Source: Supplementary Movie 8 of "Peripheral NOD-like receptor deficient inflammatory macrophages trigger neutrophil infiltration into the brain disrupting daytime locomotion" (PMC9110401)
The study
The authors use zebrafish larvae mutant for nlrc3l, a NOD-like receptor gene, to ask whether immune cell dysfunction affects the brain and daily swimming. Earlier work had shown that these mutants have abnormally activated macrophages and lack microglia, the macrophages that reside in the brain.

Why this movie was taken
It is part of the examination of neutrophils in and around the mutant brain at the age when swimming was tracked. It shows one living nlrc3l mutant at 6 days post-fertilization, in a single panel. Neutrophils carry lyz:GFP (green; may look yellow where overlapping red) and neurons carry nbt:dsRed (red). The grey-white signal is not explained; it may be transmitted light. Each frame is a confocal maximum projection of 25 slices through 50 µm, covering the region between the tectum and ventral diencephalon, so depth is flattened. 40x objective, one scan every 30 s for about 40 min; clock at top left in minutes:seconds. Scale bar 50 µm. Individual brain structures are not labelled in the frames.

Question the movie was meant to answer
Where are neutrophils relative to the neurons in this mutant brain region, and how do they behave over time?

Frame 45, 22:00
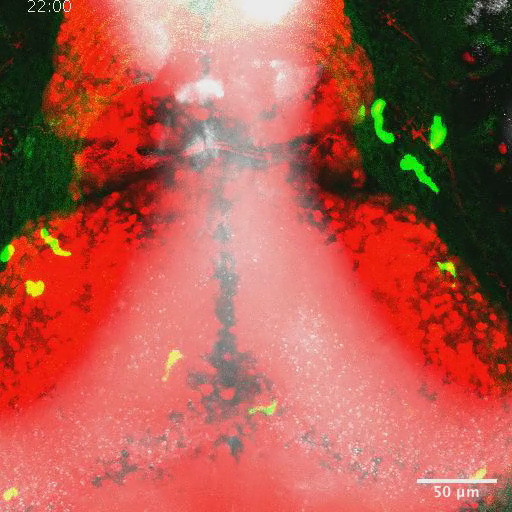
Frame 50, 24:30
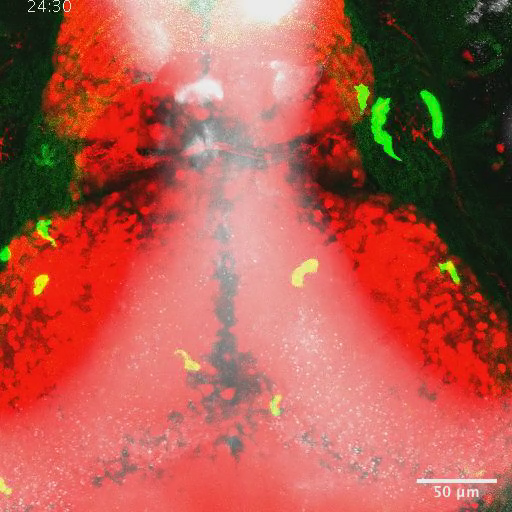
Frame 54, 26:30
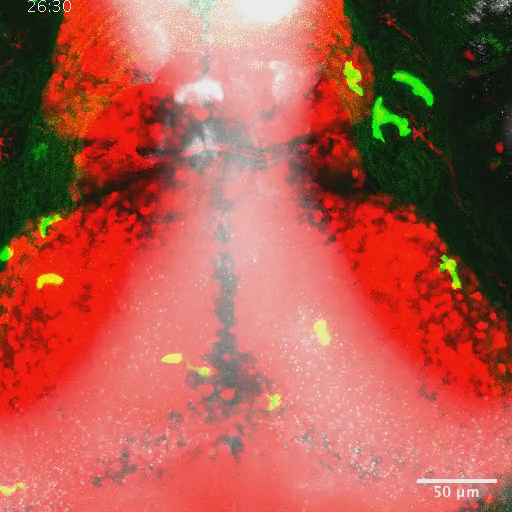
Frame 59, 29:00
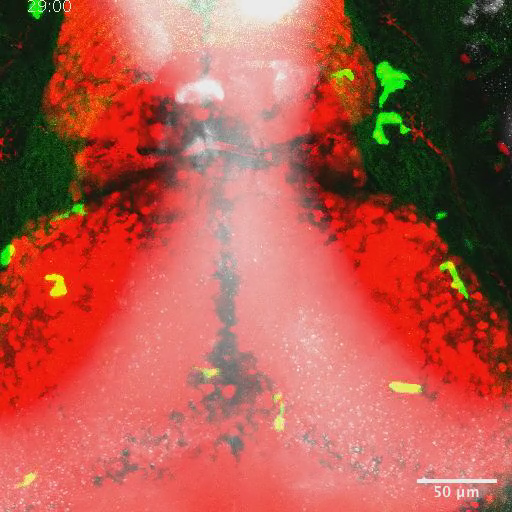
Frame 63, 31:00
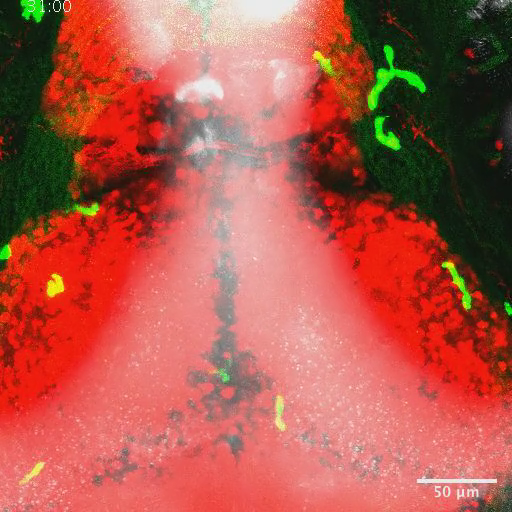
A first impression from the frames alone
Presumed blood-borne neutrophils appear as whole, smooth cells, so they may be pausing in brain vessels. Seen: smooth rods or ovals with sharp outlines appear for one or a few scans at 22:30, 23:00, 24:30 (curved), 26:00-27:30 and 29:00, unlike the row of separate spots at 00:30. Known: a confocal slice takes an appreciable part of a second (25 slices in at most 30 s), so a freely flowing cell should appear as fragments or streaks. Inference: an intact outline implies the cell was nearly still while it was scanned. Many of the single-scan cells would then be stop-and-go or rolling cells rather than free flow, and the single arrest in the summary may be the longest of several. Adhesive or narrow capillaries are both possible.

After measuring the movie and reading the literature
Brief whole neutrophils: one pauses, others undecided
In one mutant fish brain, 11 neutrophil appearances were whole smooth cells; only one of them stayed still across scans (about 90 seconds), and for the other ten a sharp outline does not show that they had stopped, because a line-scanning laser can draw a moving cell as whole too.

What decides whether these cells pause, raw slices or fast imaging with a vessel label, is not in the file. Within that limit: neutrophils appear over the diencephalon of this 6-day nlrc3l mutant as whole, smooth rods or ovals. All 5 time points named by the first reader hold up, and I count 11 such appearances in the movie. They are neither noise nor repeated frames.

One of the 11 stays. From 26:00 to 27:30 it moves at most 0.6 µm per scan with 82-93% overlap, then vanishes. A cell at 22:30 covered the same spot, which suggests a shared vessel, though none is labelled. A lingering tectal cell was about as still in the same scans, so it is the sudden arrival and loss, not stillness, that sets this cell apart.

The other ten last one scan, and the reader's step from intact outline to 'nearly still' does not hold as a rule. Slices are drawn line by line, and a cell is drawn in at most some 30-70 ms, too short for moderate movement to tear it. The row at 00:30 is itself made of intact spots 15-24 µm apart, readily explained as one moving cell in successive slices: at least 12-20 µm/s, slow beside the roughly 0.6 mm/s reported for larval midbrain blood.

In a simulated scan at 1.2 s per slice, still cells always gave one image of the observed shape; at 20 µm/s 45 of 60 runs gave rows; at 50-100 µm/s 20-22 of 60 gave a single normal-shaped image; at 600 µm/s 2 of 60. With 0.1 s slices, 30 of 60 runs at 600 µm/s matched. The Methods do not give slice time for this movie. The slowest timing therefore favours pauses, against my undecided reading; faster timing does not.

Other movies do not settle it. Another mutant shows whole cells and a row that the authors label 'circulating'; a rescued mutant shows a row; two siblings show no events. Cause and genotype link are untested.

The paper already counts such cells as flowing, and Fig. 7d circles the 13:30 and 29:00 cells of this movie. I found no mention of the arrest in the parts read; Supplementary Fig. 10 was read as a legend only. Transient neutrophil adhesion in brain capillaries is known in mice. What is left is one unreported arrest, and a caution that a single-timepoint appearance does not separate flow from a brief stop.

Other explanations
1. Most single-scan cells were nearly still (arrests under about 60 s): about 30%. For: size and detection odds at 1.2 s per slice; one true arrest. Against: 0 of the other 10 persists to a second scan; moving cells give the same shapes; no appearance lasts 2-3 scans.
2. Ordinary or moderately slow flow caught in one slice, except the arrest: part of the mixed explanation. For: row at 00:30 with intact spots; extra spots in the same scan at f3 and f23. Against: at 0.6 mm/s and 1.2 s slices only 2/60 runs match.
3. In-plane rolling at 10-50 µm/s: if slices take about 1.2 s, 16/60, 13/60 and 22/60 runs match and 17-45 of 60 give rows, so weakened, not excluded; with 0.1 s slices it fits. It fits the 00:30 row (at least 12-20 µm/s).
4. Tissue neutrophils crawling in and out of the slab: about 7%. For: a lingering cell is as still as the f53-56 cell. Against: sudden appearance and loss within one scan.
5. Codec or frame-copy artefact: under 3%. Against: neighbours change in the same frames.

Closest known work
Nearest: PMC7303150 (passages opened): circulating neutrophils transiently adhere in cortical capillaries of Alzheimer-model mice; same kind of brief arrest, but shown with labelled plasma in mice. Left as new here: one about 90 s arrest of a presumed blood-borne neutrophil in one nlrc3l mutant zebrafish, vessel unproven.
PMC9110401 (source, opened): same movie; calls single-timepoint cells circulating.
PMC4192594 (passages opened): neutrophils held and crawling in mouse skin capillaries near bacteria; different tissue and stimulus.
PMC3419171 (passages opened): larval zebrafish midbrain blood flow, about 0.59 mm/s in controls; no neutrophils.
PMC11710454 (not opened, search abstract): neutrophils obstruct about 2% of capillaries in APP/PS1 mice.
None of the 7 searches returned a paper on neutrophil pausing in nlrc3l brain vessels.

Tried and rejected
- Width as a one-slice versus many-slice test: arrested cell 8.5-9.1 µm, row spots 5.7-7.6, isolated cells split (f3, 28, 46, 47, 50, 51: 7.7-9.9; f18, 23, 54, 59: 6.3-6.8), f51 the widest of those on red. Background colour differs between groups and changes contrast, so rejected.
- Burst at f46-59: p = 0.11.
- Linking f46-f47 or f50-f51 as one moving cell: identity cannot be established across 30 s.
- Comparison with lingering cells: the mid-left box picked the wrong object at f53-54 and is not used; the tectal cell was about as still as the arrested cell, so stillness alone does not separate them.
- Mutant versus sibling pause frequency: sibling movies had 0 events.

